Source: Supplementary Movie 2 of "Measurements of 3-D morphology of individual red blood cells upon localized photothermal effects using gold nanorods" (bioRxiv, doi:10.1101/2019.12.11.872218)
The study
The authors place human red blood cells from healthy volunteers, in Alsever's solution, on a coverslip coated with gold nanorods. A focused 808 nm near-infrared laser (beam diameter 8.5 µm, centred on the cell) heats the nanorods and so the cell. Label-free optical diffraction tomography images it in 3-D.

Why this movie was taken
It follows one cell through a train of laser pulses (2.3 s pulses, 4.6 s interval). By the text, this is the high-power condition, 0.84 mW (estimated maximum 90 °C); the power is not printed in the frames. Three views of the cell are shown: x-z (top), x-y (bottom left) and y-z (right), with dotted guide lines through the x-y view. Colour is refractive index n, from 1.35 (white) through yellow and red to 1.39 (black); higher n means more concentrated haemoglobin. The label gives time in seconds and laser on or off. Black scale bar, length not stated.

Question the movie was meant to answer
How do the shape, size and refractive index of a single red blood cell behave as the heating laser is repeatedly switched on and off?

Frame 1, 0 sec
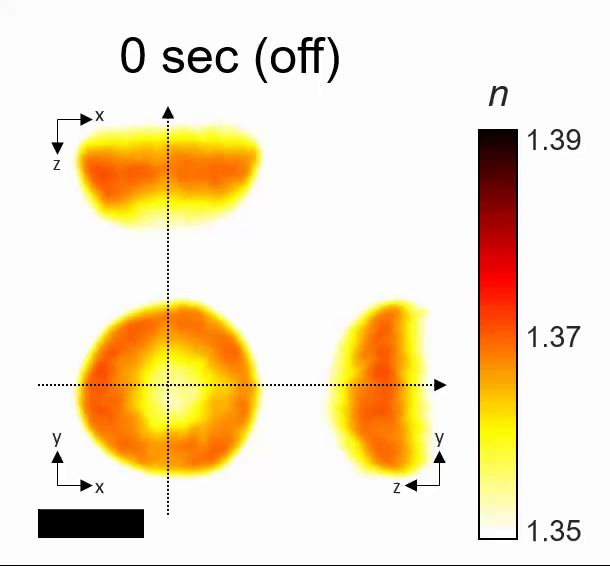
This is a single human red blood cell, essentially a bag of concentrated haemoglobin with no nucleus or organelles, so its refractive index mainly reports haemoglobin concentration, lowered where the cell is hot or thinner than the microscope can resolve. A lipid bilayer encloses it, pinned to an elastic spectrin-actin network by ankyrin and protein 4.1 complexes. Surplus membrane area relative to volume lets a healthy cell rest as a dimpled disc and fold through capillaries; ion and water balance sets its volume. The gold nanorods beneath it will turn near-infrared light into heat. In other work, spectrin denatures near 49–50 °C (PMC6526551), and haemoglobin at higher temperatures, so pulses estimated to peak near 90 °C test whether the cell deforms and recovers or is permanently damaged.

Before heating, the cell is intact. Haemoglobin fills a nearly circular rim, slightly flattened on some sides, at about 1.368, while the centre reads only about 1.354, probably because the cytoplasm there is too thin to resolve rather than more dilute. The three views agree with one another as brightest-point projections, not slices, so the dense band crossing the side views is largely the rim seen edge-on and the hollow itself is hidden. Pale material extends past the rim along z, probably blurred thin cytoplasm that includes the floor of a shallow bowl. The sharp outline gives no sign of haemoglobin leakage or large membrane buds.

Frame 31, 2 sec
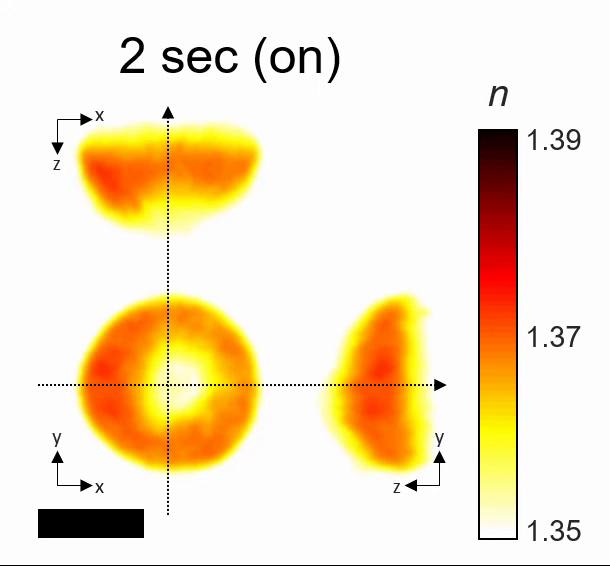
The first heating pulse is reshaping the cell within about 2 s without bursting it. Its mean diameter does not measurably change, but its flattened sides round out and one face bulges about 3–5% further along z. The pale centre falls by about 0.001, to near 1.352 at its palest, and spreads slightly, while one side of the rim rises to about 1.371 and the opposite side falls toward 1.366. The rim as a whole keeps its average index.

General dehydration should raise the whole rim, so this opposing pattern is better explained by the thin floor bending outward and cytoplasm thickening one side of the rim, or by the cell tilting; its image also shifts sideways by about 3% of its diameter, as tilt or heat-bent light could produce. Lasting differences in haemoglobin concentration are less likely, because haemoglobin diffuses in red cells at about 17 µm²/s by one measurement (PMC5585185), enough to even out across the cell within seconds.

Heat probably softens the spectrin network and changes the membrane's preferred curvature, letting the surplus membrane take a new shape. Hot water has a lower index, so some central paling may be thermal. The cell keeps its haemoglobin and sharp outline; only the laser-off state can show whether the deformation reverses.

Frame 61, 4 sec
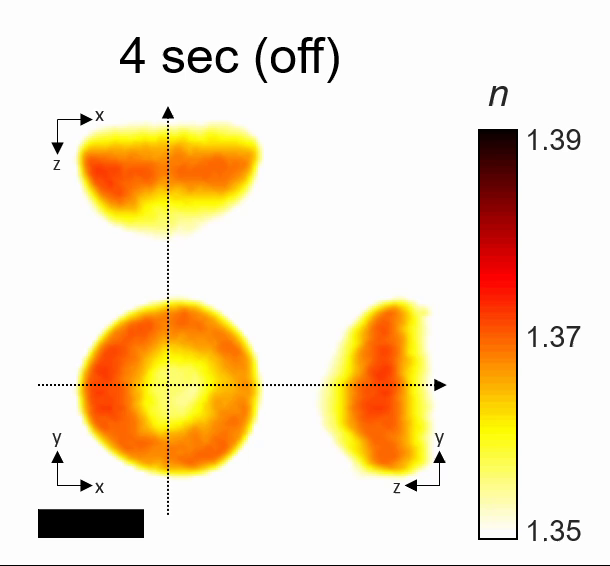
With the laser off, the cell recovers only partly. Its centre rises from about 1.3535 to 1.356, slightly above its pre-heating value, the sideways shift largely reverses and the outline regains some of its flattened sides. The bulge along z stays as tall as during the pulse or slightly taller, and the mean diameter barely changes, so the cell has not visibly returned to its original shape.

In similar nanorod heating, the local thermal gradient forms within milliseconds (PMC10959403), so the cell is probably near ambient temperature again. Cooling water could account for much of the central rise and for the roughly 0.001 rise in the part of the rim that had paled. The denser side stays near 1.371, however, so cooling is not uniform in its effect; the thin floor has probably also moved or thickened slightly, or a tilt has partly reversed.

The retained dome suggests that the spectrin network has lost some elastic memory, perhaps through denaturation, although slow relaxation or adhesion to the substrate could also hold it. The outline remains sharp, with the dense interior retained, so there is still no sign of lysis.

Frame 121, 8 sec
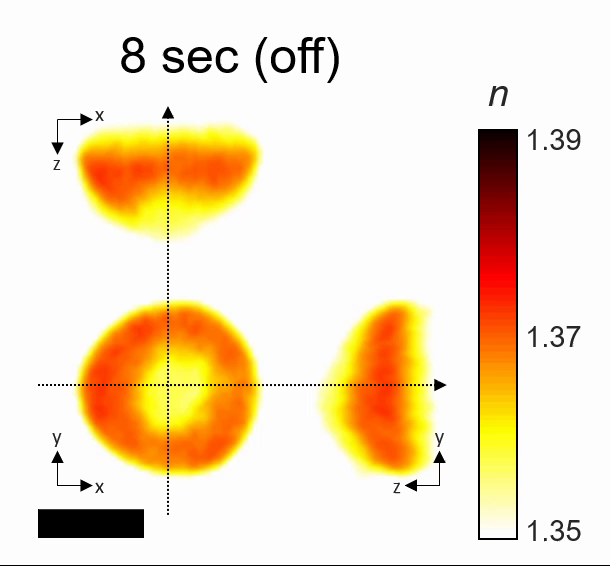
The cell's optical response to the second pulse largely reverses, but its dome keeps growing, again without lysis. While heated, its flattened sides ease without making the outline rounder overall, its centre pales and the rim falls by about 0.0006; once the laser is off, the flattened sides return and rim and centre rise by about 0.0014 and 0.002, more than they had fallen. A dip shared by rim and centre fits warm water, though it is roughly a tenth of what pure water would show near 90 °C. Either the imaged cell was much cooler than the estimated peak, or the reconstruction cancels a change it shares with the medium.

Comparing the two laser-off states largely removes that thermal effect. The rim and centre are each about 0.001 denser than at 4 s, while mean diameter is nearly unchanged. Haemoglobin has probably become slightly more concentrated as heat-stressed membrane let ions and water escape, although a thicker or tilted rim could look similar. The cell is also about 4% taller along z than at 4 s and about 10% taller than before heating, so the deformation accumulates from pulse to pulse. This strengthens the case for incomplete elastic recovery, but spectrin damage remains an inference.

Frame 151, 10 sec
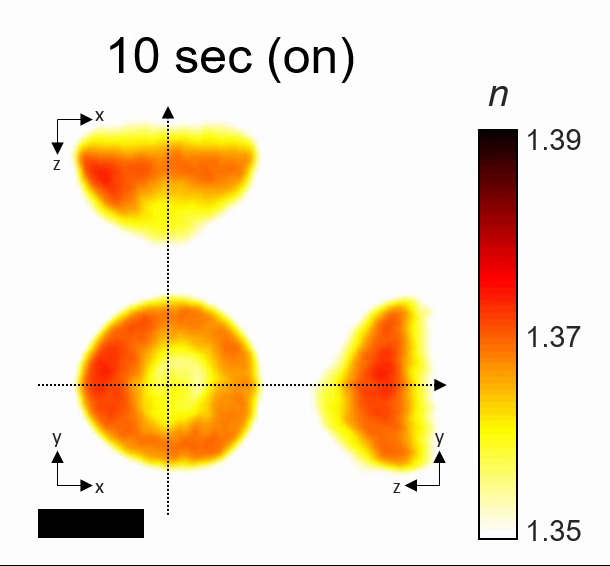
The third pulse makes the cell slightly oval rather than rounder and bends its domed face further, with no sign of lysis. Its flattened sides ease as before, but the outline narrows along one axis, taking the ratio of long to short axis from about 1.05 to 1.08, while mean diameter falls less than 1%. The dome lengthens by about 3% along z and looks more pointed.

Most of the rim pales slightly, toward 1.365–1.37, while one side holds or rises a little to about 1.372. The centre no longer simply pales as in the first two pulses: part of it falls, but the region near the axis and the dome's tip rise by about 0.001–0.002. Warming should lower the index throughout, so it can explain the paler parts but not those that rise. The floor of the bowl has therefore probably begun to thicken near the axis as hot, softened membrane bends outward; the cell's renewed sideways shift, about 3% of its diameter, means that tilt may add to the rim's asymmetry.

Part of the outline's response recurs at each pulse, which suggests that the membrane skeleton still responds elastically on top of the retained dome. Whether the ovalness and central rise last needs the next laser-off state.

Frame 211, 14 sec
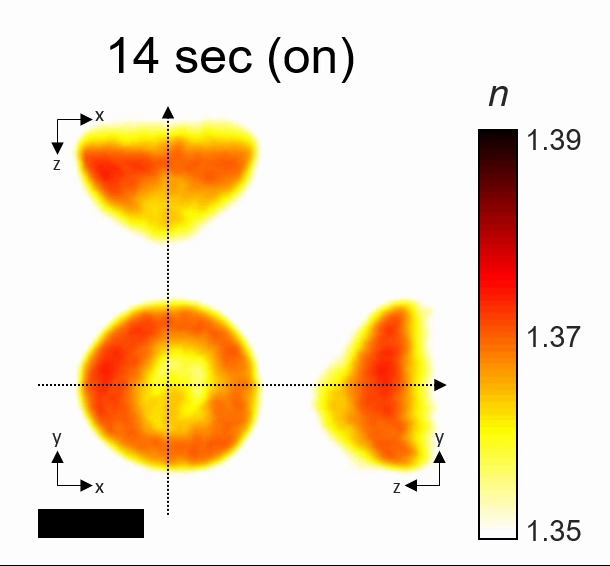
The cell's centre, already filling, now gains a distinct dense focus near the dome's tip during the fourth pulse. With the laser off at 12 s, the outline had lost its ovalness and the rim had recovered to about 1.368–1.371, so most of the 10 s asymmetry was temporary. The central rise was not: near the axis the index stayed at about 1.360, compared with 1.357 at 8 s, and little of the palest area remained. On reheating, the rim pales slightly and the outline turns oval again, much as at 10 s, but the axial spot rises to about 1.364.

Warming should lower the index there, so the cell has probably gathered more haemoglobin at the dome, either because the floor of the bowl is thickening as softened membrane shifts outward, or because heated haemoglobin has begun to aggregate locally. The focus appears at the same place near the axis in the side and face-on views, so it is a real local feature rather than two overlapping parts of the rim; tilt alone is a poor explanation.

The mean diameter barely changes and the outline stays sharp, without visible lysis. The next laser-off state will test whether the focus persists.

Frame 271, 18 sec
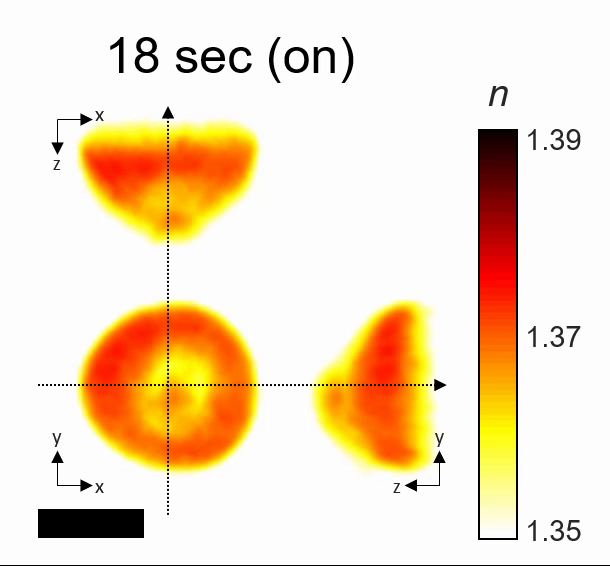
The dense focus survives cooling, so it is no longer just a response to heat. With the laser off at 16 s, the cell keeps a small core of about 1.366 at the dome's tip, and the fifth pulse strengthens it to nearly 1.368 instead of erasing it. A paler zone, palest near 1.359, still separates this core from the haemoglobin-rich rim.

A focus this local, near the beam axis, could be haemoglobin beginning to denature and aggregate where heating is strongest, or a central pocket of cytoplasm held by permanently bent membrane, as in a target cell; index alone cannot separate them. Soluble haemoglobin should even out between connected regions within seconds, so the paler zone is probably thin cytoplasm and a lasting core must be either thicker or immobile.

Between the two heated states, the rim has risen by nearly 0.001 while mean diameter has shrunk about 1%, consistent with gradual water loss. At 16 s the outline also stayed partly oval with the laser off, and this pulse changes it only slightly, unlike the clear swings at 10 and 14 s. The cell is therefore holding more of its heated shape and responding less, which suggests a skeleton that has stiffened or yielded. The outline remains intact, without visible lysis.

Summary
A red cell's shape depends on a lipid bilayer tied to a spectrin skeleton, surplus membrane and controlled water content; its refractive index mainly reports haemoglobin concentration. At 0 s this cell was probably a shallow bowl, with a rim near 1.368 and a centre near 1.354. The first pulse (2 s) rounded its flattened sides and domed one face; at 4 s the centre's index had recovered but the dome remained, and it was taller by 8 s. Each pulse eased the flattened sides, though from the third (10 s) the outline became oval rather than rounder. The centre rose near the axis at 10 s and stayed raised at 12 s; a dense focus appeared at the dome's tip at 14 s, persisted with the laser off at 16 s and strengthened by 18 s. By then the cell was about 2.5% narrower and about 15% taller than at 0 s. It probably combined elastic deformation, lasting membrane or skeletal change and perhaps some water loss. Lysis was never visible.

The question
The movie answers this partly, with ten snapshots about 2 s apart. Shape shows a small reversible response on top of a cumulative change: the dome survives cooling and grows (0, 4, 8, 12 s), and the core follows (14, 16, 18 s). Diameter falls only slightly while height along z grows. Volume cannot be read, because the three views behave as brightest-point projections, which also hide the hollow face. From the second pulse the rim's index dips during heating, by at most about 0.0007, but its laser-off value climbs steadily: 1.3677, 1.3682, 1.3690, 1.3694 and 1.3701 at 0, 4, 8, 12 and 16 s. The movie ends with the laser on, so recovery after the fifth pulse is unseen.

Two companion recordings frame this response, though their powers are not printed. In one, the cell's rim rises more weakly (about 0.0014 by 16 s) without a dome or core. In the other, the first pulse collapses the cell to about three quarters of its diameter with index above 1.39, and it then fades from view by 14 s, as expected for lysis. The present cell is therefore between these outcomes. One cell without an unheated control cannot establish mechanism, temperature or permanence.

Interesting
The dome-tip core could be denaturing haemoglobin or cytoplasm trapped by bent membrane. Its persistence from 14 to 18 s is fairly certain, its cause is not. Which face touches the nanorods is unclear, and aggregation should favour the hottest face. Haemoglobin absorption spectra, light scattering and long recovery imaging would help separate these.

The interior looks denser without obvious swelling. An unselective ion leak should eventually swell a red cell, so selective potassium and water loss is possible, although citrate in Alsever's binds the calcium that opens Gardos channels. My confidence is low, because projections report peak index and a thicker rim would also raise it. Whole-cell volume and dry mass, with a Gardos blocker or altered external potassium, would test it.

The dips on heating are far smaller than water near 90 °C should give, roughly 0.01. The cell may have been much cooler than the estimated peak, or the reconstruction may cancel a change shared with the medium; direct thermometry would settle this.

The outline changes least at the fifth pulse, after keeping part of its oval heated shape at 16 s, suggesting that the skeleton yields or stiffens. My confidence is low to moderate for the trend, which rests on one pulse, and low for the cause. Membrane flicker between pulses, spectrin labelling and pulses held below about 49 °C would test spectrin denaturation.

